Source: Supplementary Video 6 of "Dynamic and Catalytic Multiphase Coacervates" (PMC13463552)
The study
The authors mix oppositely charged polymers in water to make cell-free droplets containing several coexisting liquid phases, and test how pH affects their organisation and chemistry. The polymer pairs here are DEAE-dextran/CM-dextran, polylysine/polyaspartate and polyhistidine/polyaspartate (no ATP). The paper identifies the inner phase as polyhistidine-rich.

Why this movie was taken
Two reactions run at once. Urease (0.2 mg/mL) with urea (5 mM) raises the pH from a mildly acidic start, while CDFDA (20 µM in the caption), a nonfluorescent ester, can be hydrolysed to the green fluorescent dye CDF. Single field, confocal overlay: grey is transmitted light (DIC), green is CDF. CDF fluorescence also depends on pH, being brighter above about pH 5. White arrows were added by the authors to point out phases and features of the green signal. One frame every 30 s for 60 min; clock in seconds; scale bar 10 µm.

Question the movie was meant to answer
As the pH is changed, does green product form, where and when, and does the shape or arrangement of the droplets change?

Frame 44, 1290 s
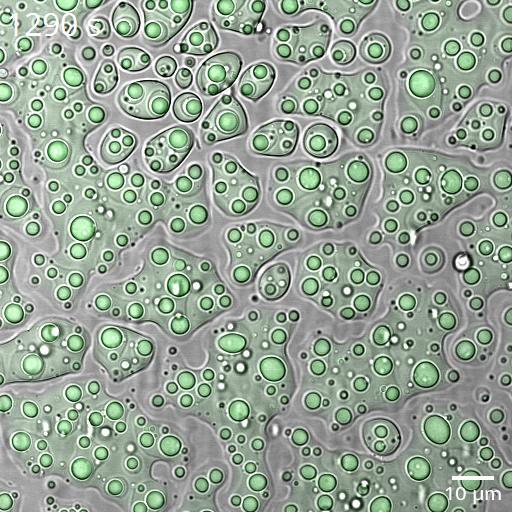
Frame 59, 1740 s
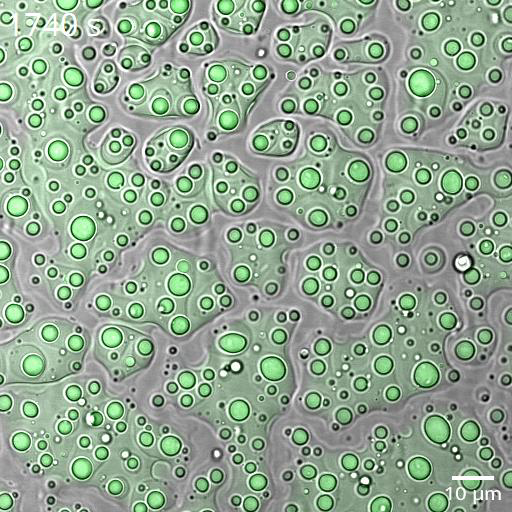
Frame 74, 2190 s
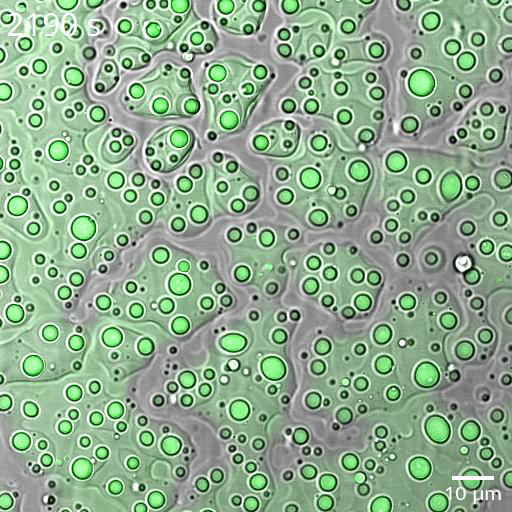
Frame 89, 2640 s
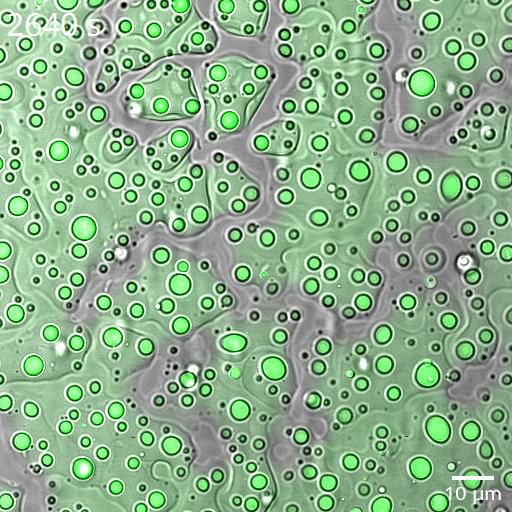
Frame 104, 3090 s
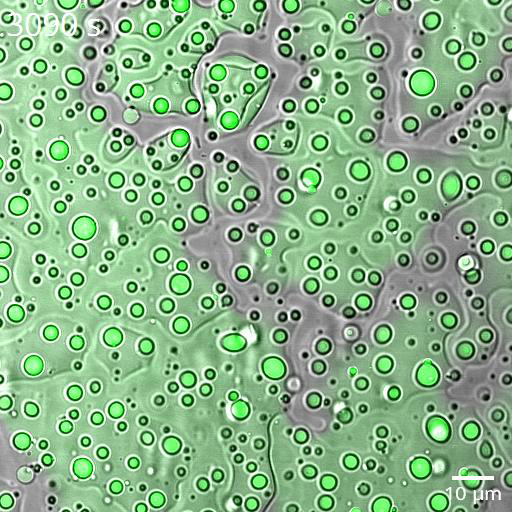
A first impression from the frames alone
Bodies in the shell slowly change from pale or bright spots into sharp CDF-positive spheres. Seen: the body in the pentagonal patch is faint-edged near frames 44-55 and becomes a dark-ringed, strongly CDF-positive sphere by about frames 89-97. The other is bright white in frames 55-79, turns CDF-positive by about frames 83-89, then drifts to a large core and rests there by about frame 100. This links the white bodies and the late CDF-positive bodies as one population. Inference: they may be cores sinking through the shell into focus over many minutes, which would act as a falling-ball viscometer for the shell. A real change in composition or refractive index would look similar.

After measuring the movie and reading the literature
White spots are probably out-of-focus inner droplets
At least two, probably three, of 21 long-lived white spots inside the large droplets turned into separate green inner droplets, most likely because they moved into focus, while more of them disappeared on touching a larger inner droplet.

Height was never measured, and one test I first relied on failed its control, so this is a modest result.

Nested coacervate droplets here carry white bodies in their shells. The two bodies named by the first reader do become green, dark-ringed cores. Body A is white until frame 39 and pale green at frame 40, in the frame in which its shell fuses with a neighbour; its ring then darkens over about 40 min. Body B, itself made by fusion of two white bodies at frames 40-41, loses brightness fastest at frames 86-90, gains a dark ring by frame 97, moves about 6 µm sideways and rests on a large core.

The green change is partly display. CDF is added to grey and clipped at 255, so a bright body cannot show it. A is as green as the big cores once it can be read.

Is this height? Both bodies follow the order expected of a small lens coming into focus, and a focus step at frames 5-6 moves fixed cores along the same axis. The fast steps are local: settled cores do not change at frames 39-40, and their centres do not change at 86-91. Against this, eight of eight settled cores also darken slowly, and six of eight lose CDF at the end. Focus drift or a common optical change therefore explains some of A's slow phase, and the late CDF fall of A and B cannot be used. A still closes on the settled cores over time, but a floor in darkness may exaggerate that. I put a height change at about 75%.

How common is it? Of 21 long-lived white bodies in shells, 3 became separate green bodies, 2 turned pale green and then vanished at a core, 8 vanished after touching or overlapping a core, 1 fused with another white body, 1 is ambiguous and 6 are unclear. Joining a larger core is thus the more frequent apparent fate. This fits their being cores, though in projection some may simply pass over.

The cause is untested. Shell fusion clearly coincides with one of three conversions, and several bodies stay white through fusions. Free fall is not shown either: A and B differ several-fold in rate, and drift confounds the slow part. A viscosity cannot be drawn from this movie.

The paper does not describe these bodies. Figure 6b shows them, and Supplementary Figure 33 shows this field at six times only. The nearest opened work is sinking of liquid nuclear bodies in frog oocytes. What remains is a caution for single-plane core counts.

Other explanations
1. Global focus drift or a common optical change accounts for the slow phase, about 40% for most of A's slow phase. For: 8 of 8 settled cores darken and 6 of 8 lose CDF late. Against: the gap between A and settled cores narrows; it cannot explain the two fast local steps.
2. Composition or refractive-index change at fixed height, about 12%. For: pH and CDF are changing; ring darkening in settled cores could also be an index change. Against: A's 30 s step with neighbours unchanged; A's CDF equals that of big cores at once.
3. White and green bodies are different objects, about 8%. For: A jumps 7 px in 30 s, at a fusion. Against: same size, isolated position; B is continuous, mostly 0-4 px per frame.
4. Free Stokes fall (falling-ball viscometer), about 20%. For: A's smooth slow phase, which is however confounded with drift. Against: bodies with similar final ring radius (about 4 px) need about 24 min (A) and 6-8 min (B) for the same brightness loss; B moves about 6 µm sideways. The rate comparison is weakened by drift.
5. Held near the shell roof and lowered when shells fuse or flatten, about 35%. For: A, 1 clear coincidence. Against: B only possible, row 26 none; several white bodies stay white through fusion (rows 3, 13).
Rivals 4 and 5 are versions of the height explanation; the remainder is undecided.

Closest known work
Nearest opened: PMC4649616 (Feric, Broedersz, Brangwynne 2015). Liquid nuclear bodies in frog oocyte nuclei creep under gravity and Stokes-type analysis gives a host viscosity of about 1-2 Pa s. Same: dense liquid bodies sinking in a softer host, used as a viscosity probe. Differs: actin network in cells, 3D imaging and centrifugation; here synthetic coacervates and no height data. Left as new: only the description that long-lived white bodies in coacervate shells can be cores above the plane that later join larger cores or come into view; the physics is known.
Not opened (abstracts): PMC7026440, depth from holographic refocusing of sedimenting microspheres, in oil; PMC12716314 and PMC12232295, wetting changes in multiphase coacervates, by additives. My searches covered titles and abstracts only.

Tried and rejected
Late CDF fall as proof of passing through focus: withdrawn; settled cores do it too (6 of 8). My earlier statement that settled cores hold at 73-74 used fixed positions and was misleading. Stokes viscosity: not calculated, no height or density. CDF of white bodies: unreadable, G clipped. Whole-field white-blob fall (88 at f22 to 2 at f118): not evidence of sinking, since it mixes free and enclosed bodies and many vanish at cores. Automatic fate read-outs at fixed positions: unreliable, replaced by the by-eye table, scored once and unblinded. B after f99 in a check slid into the big core; replaced by a check. First profiling script printed nothing.

